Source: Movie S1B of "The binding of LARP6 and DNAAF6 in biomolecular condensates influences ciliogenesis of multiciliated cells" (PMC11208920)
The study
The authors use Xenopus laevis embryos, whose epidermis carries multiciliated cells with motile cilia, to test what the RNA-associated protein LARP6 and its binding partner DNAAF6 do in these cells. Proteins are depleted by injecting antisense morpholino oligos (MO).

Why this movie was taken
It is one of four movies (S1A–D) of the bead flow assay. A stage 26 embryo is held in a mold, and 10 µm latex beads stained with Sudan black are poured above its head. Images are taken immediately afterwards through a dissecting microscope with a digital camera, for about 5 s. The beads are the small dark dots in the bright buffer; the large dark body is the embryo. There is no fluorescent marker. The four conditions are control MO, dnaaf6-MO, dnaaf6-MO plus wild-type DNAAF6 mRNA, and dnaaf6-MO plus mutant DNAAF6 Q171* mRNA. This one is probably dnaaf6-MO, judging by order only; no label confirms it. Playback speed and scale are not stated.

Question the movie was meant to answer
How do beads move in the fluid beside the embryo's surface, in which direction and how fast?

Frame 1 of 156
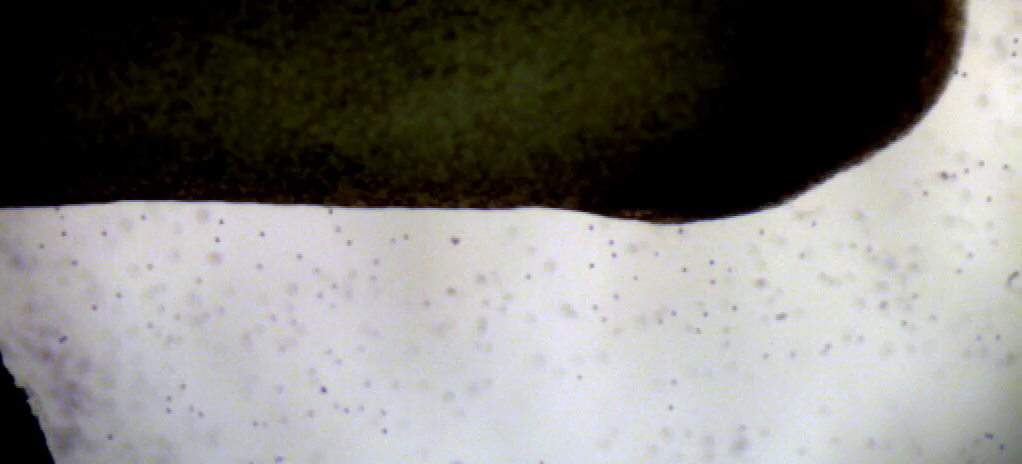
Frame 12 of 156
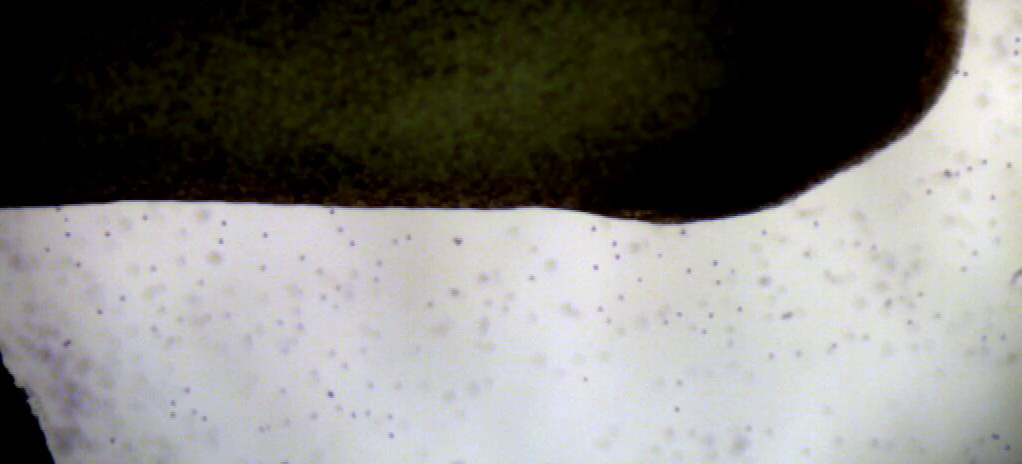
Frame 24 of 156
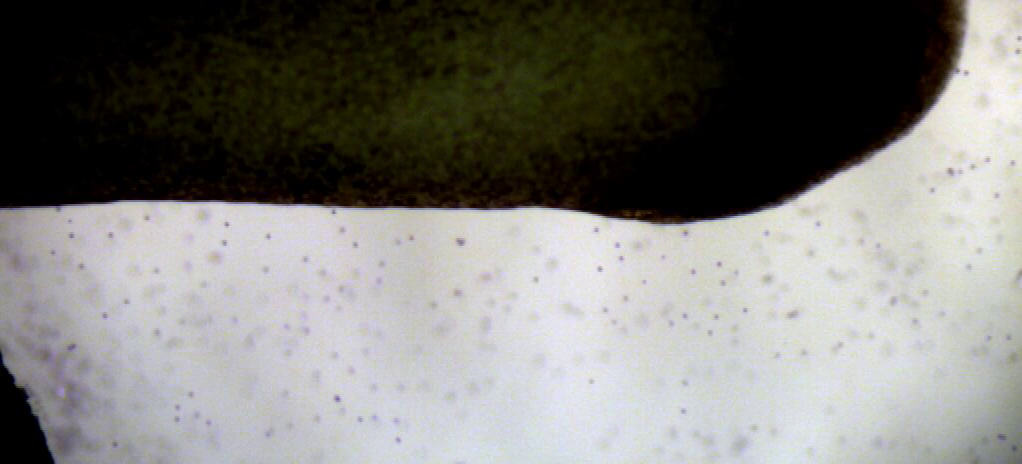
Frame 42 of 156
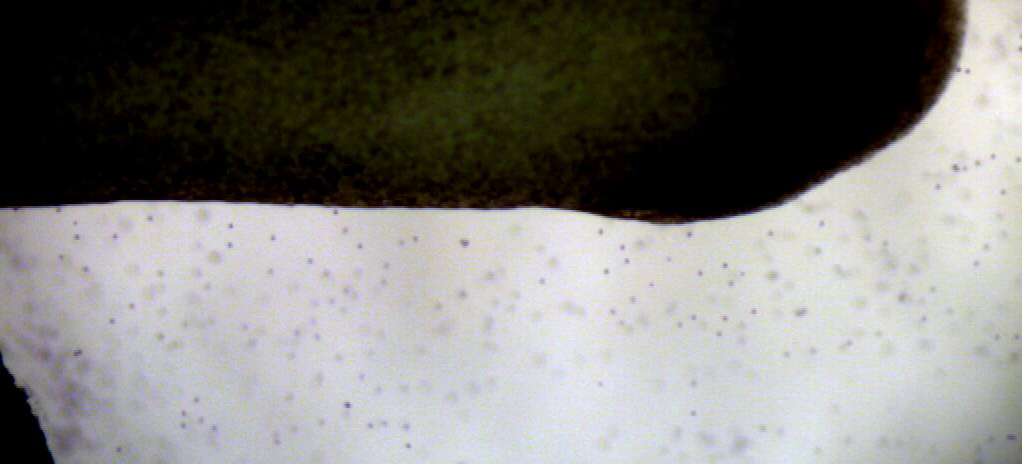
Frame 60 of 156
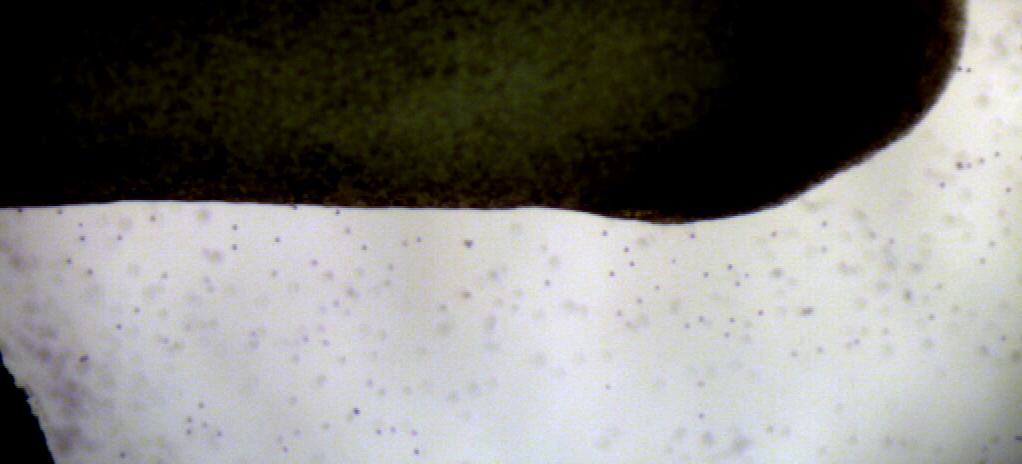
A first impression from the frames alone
Defocused particles move in toward the skin while sharp beads beside them keep level or move outward. The notes treat defocused beads as almost still, and some are. But at least three hazy particles near the turn travel toward the rounded end and also inward, and at least two of them close on the skin. A large dark hazy one moves inward more steeply than the body edge recedes, so it closes on the skin by roughly two bead diameters. A fainter smear next to the edge does the same. Sharp beads in the same projected region go parallel to the flank or slightly outward. The fluid therefore seems to move in different directions at different depths, with inflow at one level and outflow at another. The notes report only the outflow, as beads emerging at the flank outline. A cross-body circulation could come from convection around a dark, lamp-warmed embryo, from flow squeezed over and under the body, or from weak ciliary pumping on faces not seen in profile. Any of these would change what the projected near-skin speed says about the cilia. The depth order and the driver are guesses.

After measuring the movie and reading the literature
Fluid beside frog embryo flows oppositely at depth
Where the belly outline of a frog embryo with impaired cilia curves, 18 of 22 out-of-focus beads drifted toward the skin while 20 of 21 sharply focused beads in the same stretch drifted away, so the water there moves in different directions at different depths.

The cause of this flow cannot be tested with these files: there is no focal series and no dead, deciliated or unpoured control, and each condition is one embryo.

The movie shows a dnaaf6 morphant with beads beside its ventral outline. The first reader saw hazy beads near the turn closing on the skin while sharp neighbors did not. Tracking confirms this. I reduced the file to about 26 distinct images and measured each bead's blur. At the turn, 18 of 22 hazy beads move toward the skin, 1 away and 3 barely at all; 20 of 21 sharp beads move away. Motion away from the skin falls with blur (rho -0.82, n=47). In non-overlapping patches holding both kinds, 12 of 14 show opposite directions. Blurring the movie artificially leaves bead directions unchanged.

The pattern is local. On the left flank 15 of 19 hazy beads are nearly still, 2 go in and 2 out; at the rounded end 5 of 23 go in and 18 are nearly still. There the hazy beads look merely slow. Of 40 hazy tracks in the right half, 18 close by more than about a bead diameter, 1 recedes and 21 do neither.

The Q171* movie repeats it more weakly: 18 of 36 hazy beads go in at the turn, 2 out, 16 nearly still, against 27 of 31 sharp beads out. In the WT-rescue movie hazy beads are seen crossing outward streaks, but its tracked hazy beads at the turn split 2 in, 2 out and 2 nearly still, and no sharp bead was tracked there. The control movie does not show it and has too few moving hazy beads to decide.

I infer an inflow layer toward the floor. Color contrast predicts direction beyond blur (partial correlation 0.55 and 0.65), but the simpler red-blue blur sign fails as evidence, since 56 of 58 sharp beads share it.

Residual cilia are my best guess for the driver, at about 45%. Leftover motion from pouring is a close rival: filming began at once, and speeds fall within the clip. Convection is possible.

The paper reports only speed. Fig. 5A contains hazy dashes without comment. The nearest paper opened maps flow over Xenopus skin by OCT; I found no report of opposed directions at different depths in ten searches, though I did not view its figures. Return flow at another level is ordinary fluid mechanics. The practical lesson is to keep hazy and sharp beads apart when measuring direction near the turn.

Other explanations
1. Leftover circulation from pouring, turned back by mold and floor, about 30%. For: filmed immediately after pouring; speeds fall within the clip, sharp 2.34 to 2.03 and inward hazy 1.21 to 0.90 px/step in S1B, 2.22 to 1.96 and 1.06 to 0.85 in S1D. Against: nothing decisive; the decline is partial.
2. Thermal convection around a dark, lit embryo, about 18%. For: opposed layers are its expected form. Against: the fast inward S1C tracks would need stronger heating under a presumably similar lamp; weak, as only two near-skin tracks.
3. Blur-shape change or mistracking, about 5%. Against: blur control, net displacement up to 18 px at sigma about 4 px.
4. Drift or camera movement, under 1%: outline and still beads stay fixed.
5. Same streamlines, only slower near the floor: rejected at the turn, where the sign changes; sufficient on the left flank (15 of 19 near rest) and for most of the rounded end (18 of 23 near rest).
The driver shares leave room for mixtures.

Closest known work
PMC5678121 (opened) is nearest: OCT particle tracking of the flow field up to 1 mm above Xenopus tropicalis skin, flow stopping after deciliation. Same: 10 um beads, flow field beside the embryo. Left as new: opposed motion toward and away from the skin at different depths beside a morphant. Its figures and videos were not viewed, so its fields might contain return flow.
PMC12110593 (opened): bead speed after drug-induced cilia loss; no depth or direction in the passages read.
PMC11943365 (opened): review citing OCT velocimetry of dnah9-knockdown Xenopus, a suitable method; no layering in the passage.
PMC12035809 (opened): no match.
That a driven surface flow near a floor has return flow elsewhere is general fluid mechanics, not sourced here; the "known kind" rests on that.

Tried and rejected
First tracker pass had many false links; stricter filters followed. Band-split correlation did not give strong support: hazy minus sharp direction medians 5 deg in S1B, 3 deg in S1C, 0 deg in S1A, with sharp beads contaminating the hazy band. Red-versus-blue blur sign rejected as depth evidence, because sharp beads share it. The 38-of-39 pair count is demoted, because slower beads also satisfy it. S1C and S1A tracking is poor because beads streak; one S1C track (x=390, 13 px/step) is doubtful and unused. A claim that S1C proves inflow rises with cilia was dropped.

